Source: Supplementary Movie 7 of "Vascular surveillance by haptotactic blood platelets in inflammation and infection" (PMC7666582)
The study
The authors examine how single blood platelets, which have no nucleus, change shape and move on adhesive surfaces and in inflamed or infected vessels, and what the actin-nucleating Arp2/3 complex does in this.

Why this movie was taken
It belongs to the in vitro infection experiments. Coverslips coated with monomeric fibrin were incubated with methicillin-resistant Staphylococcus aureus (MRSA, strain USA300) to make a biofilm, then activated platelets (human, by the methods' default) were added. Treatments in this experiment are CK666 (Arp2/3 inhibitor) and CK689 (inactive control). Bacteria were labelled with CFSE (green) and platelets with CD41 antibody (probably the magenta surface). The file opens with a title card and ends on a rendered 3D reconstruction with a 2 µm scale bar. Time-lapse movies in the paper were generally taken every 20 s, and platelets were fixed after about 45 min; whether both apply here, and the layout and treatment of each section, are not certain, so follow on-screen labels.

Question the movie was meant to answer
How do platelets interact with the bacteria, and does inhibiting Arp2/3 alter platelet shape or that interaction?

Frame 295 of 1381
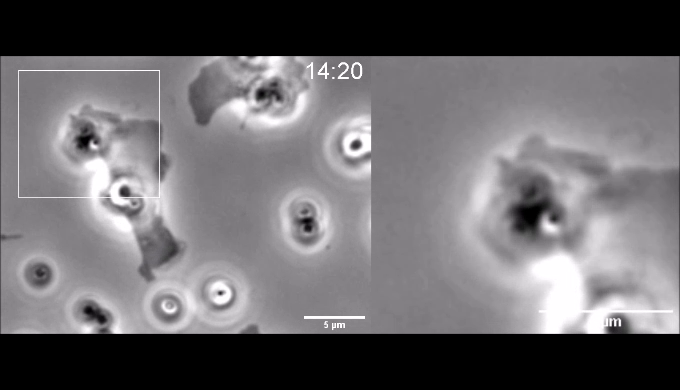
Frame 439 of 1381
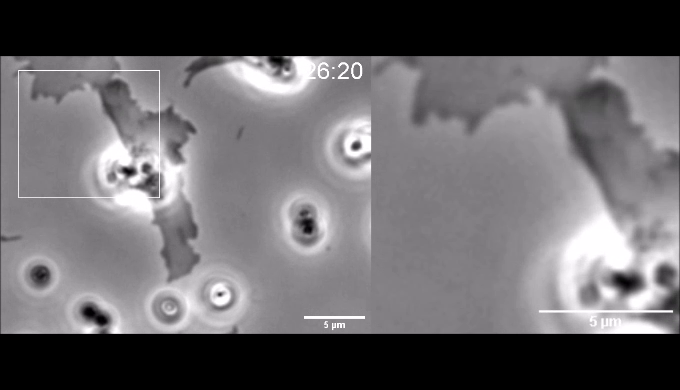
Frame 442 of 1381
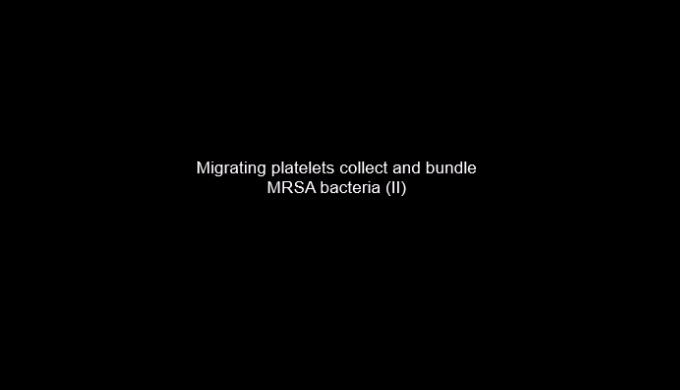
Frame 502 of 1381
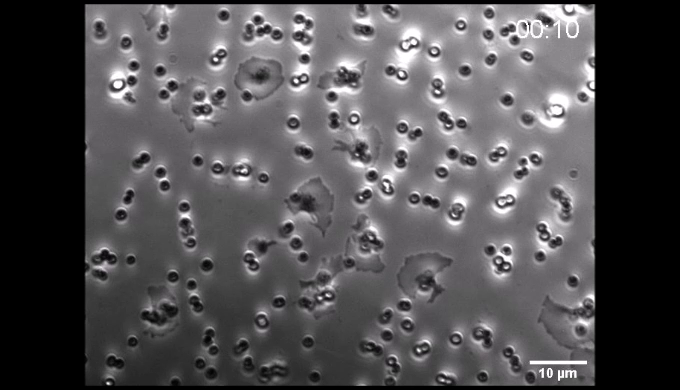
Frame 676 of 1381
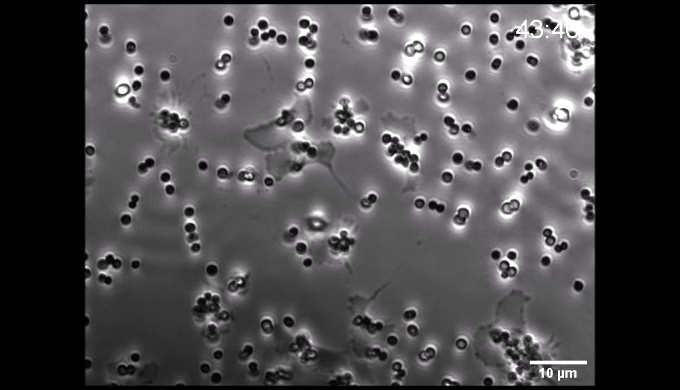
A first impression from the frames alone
Migrating, bacteria-carrying platelets appear to leave tail fragments on the fibrin. Seen: in example I the migrant has a trailing fibre at 09:40. After its body moves away, a short dark rod a micrometre or two long remains near that site, isolated from the platelet by about 16:10 and almost stationary to 26:20. In example II the initially round platelet draws a long tail (22:40). After the tail retracts, a thin streak stays near its former tip from about 32:20 to 50:20. The notes mention retraction fibres but not detached, persistent remnants. Inference: tail rupture may deposit integrin-rich membrane (similar to migration tracks or migrasomes in other cells) beside the bacteria. This would cost the platelet membrane and αIIbβ3, and might leave procoagulant or antibacterial material. Stripped or folded fibrin is an alternative.

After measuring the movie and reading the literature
Crawling platelets can leave broken tail pieces behind
As blood platelets crawl away, some of their thin stuck tails snap and leave a thread or dot on the surface for minutes; other tails pull back cleanly, stay attached or fade.

What cannot be tested comes first: Movie 7 has no live membrane or fibrin label, so what the pieces are made of is inferred.

A crawling platelet must release its rear. In these movies this is not always clean. Of 8 untreated fibres I inspected closely in Movie 7, 3 left a clear piece; 3 retracted or were lost from view, 1 faded, 1 stayed attached. The count is by eye and selected.

The first reader's two cases hold, with one correction. In example I a rod about 1.35 µm long lies free from about 16:10 to 26:20, moving no more than a fixed reference. It comes not from the obvious fibre at 09:40 but from its shorter neighbour.

Example II is the better case. The platelet narrows to a tail that thins and carries a bead. It is joined at frame 625 and separated at 628; a strand about 5.6 µm long stays about 19 minutes. About 11 minutes after breakage the bead moves some 3.1 µm along the strand and fades as the strand darkens. That suggests a fluid-filled tube, but it is one event and a floating object passed at about that time.

The fibrin rival is best tested in Movie 2, with fluorescent fibrinogen and no bacteria. In the one tail followed, a knob forms at the tip, the tail breaks and the knob stays. Its green excess is zero, equal to the stripped area, against about 80 on intact fibrinogen. The display is clipped, and a similar dark speck elsewhere has no witnessed tail, so debris can look alike.

Bacteria are therefore not required. Under CK666, two processes of one cell break into dots, some lasting to the end, so full Arp2/3 activity seems unnecessary; rates were not compared. Against generality, neither of two LifeAct tails in Movie 3 left a clear piece; Movies 4 and 6 were uninformative.

Fig. 7, the searched text, movie descriptions and review file do not report remnants. I did not open Figs 2 and 3, and Supplementary Fig. 7 was not provided.

The nearest published result is platelet integrin- and tetraspanin-rich tethers left anchored when the body detaches under flow, including in S. aureus-infected lungs (PMC13385270). Moving swellings on membrane tubes (PMC9950420) and membrane torn off by macrophages (PMC6750930) are also known.

I conclude that deposition by some tails is real and most simply platelet membrane (about 80%). What remains new is that crawling itself can do it. Cause, integrin content and any procoagulant or antibacterial effect are untested.

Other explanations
1. Stripped or folded fibrin: about 12%. For: platelets pull fibrin(ogen); Movie 7 has no fibrin channel. Against: no green in the one Movie 2 knob (but that display is clipped to black and the substrate is fibrinogen), and the strand thins out of the cell with a moving bead.
2. Still attached by an unresolved thread: about 10%. Against: a widening clear gap while the strand stays put; thinner tethers cannot be excluded.
3. Pre-existing debris or scratch: about 3% for the example II strand, higher for isolated dots. Against: it emerges continuously from the tail. For: the platelet already covered the site at the start, and similar specks exist without a seen tail.
4. Drift, compression or halo: about 2%. Against: contrast above noise, registration to fixed bacteria, persistence.
5. Bead moved by flow, or a stuck particle, rather than fluid redistribution: about 40%. For: a floating object passes near frame 682. Against: movement begins by 676 and the bead follows the strand and spreads.
6. A special response to bacteria, or one requiring Arp2/3: about 5%. Against: 1 event without bacteria and 2 processes in 1 cell under CK666. A difference in rate was not tested.

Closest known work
Nearest: PMC13385270 (opened at selected passages; abstract seen): platelet integrin- and tetraspanin-enriched tethers stay anchored to endothelium or leukocytes after the platelet body detaches, on αIIbβ3 ligation by VWF or fibrin under flow; detached ones rise in LPS- and S. aureus-challenged lungs. Same: platelet extension left anchored, infection setting. Left as new here: loss during a platelet's own crawling on a coverslip, in a few events, without marker proof. Absence of flow in these chambers is inferred.
PMC9950420 (opened): retraction-fibre swellings; swellings on tubes pulled from membrane vesicles can move along the tube. Same: beads and motion; not platelets.
PMC6750930 (opened): moving macrophages tear off ~30 nm membrane particles left on the substrate; different cell and size.
PMC6527679 (opened): migrasome markers; no platelet result in the passages returned.
PMC13100282 (opened): platelet review; passages returned describe migration, not left-behind fragments.
PMC11251984 (abstract only): neutrophil migrasomes in coagulation.

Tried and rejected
Example I rod from the 09:40 fibre: rejected, it comes from a neighbour. Need for bacteria: rejected by 1 event in Movie 2. Need for Arp2/3: not supported, 2 processes in 1 CK666 cell also break up. Remnant as gathered fibrinogen: no green in the one knob testable. LifeAct tails as proof of detached actin: 0 of 2. Automatic rod tracking before frame 340: failed in the halo. Rate per micrometre and control-versus-CK666 rate: not measured, one or two selected fields. CD41 specks in the renders as proof: not accepted.

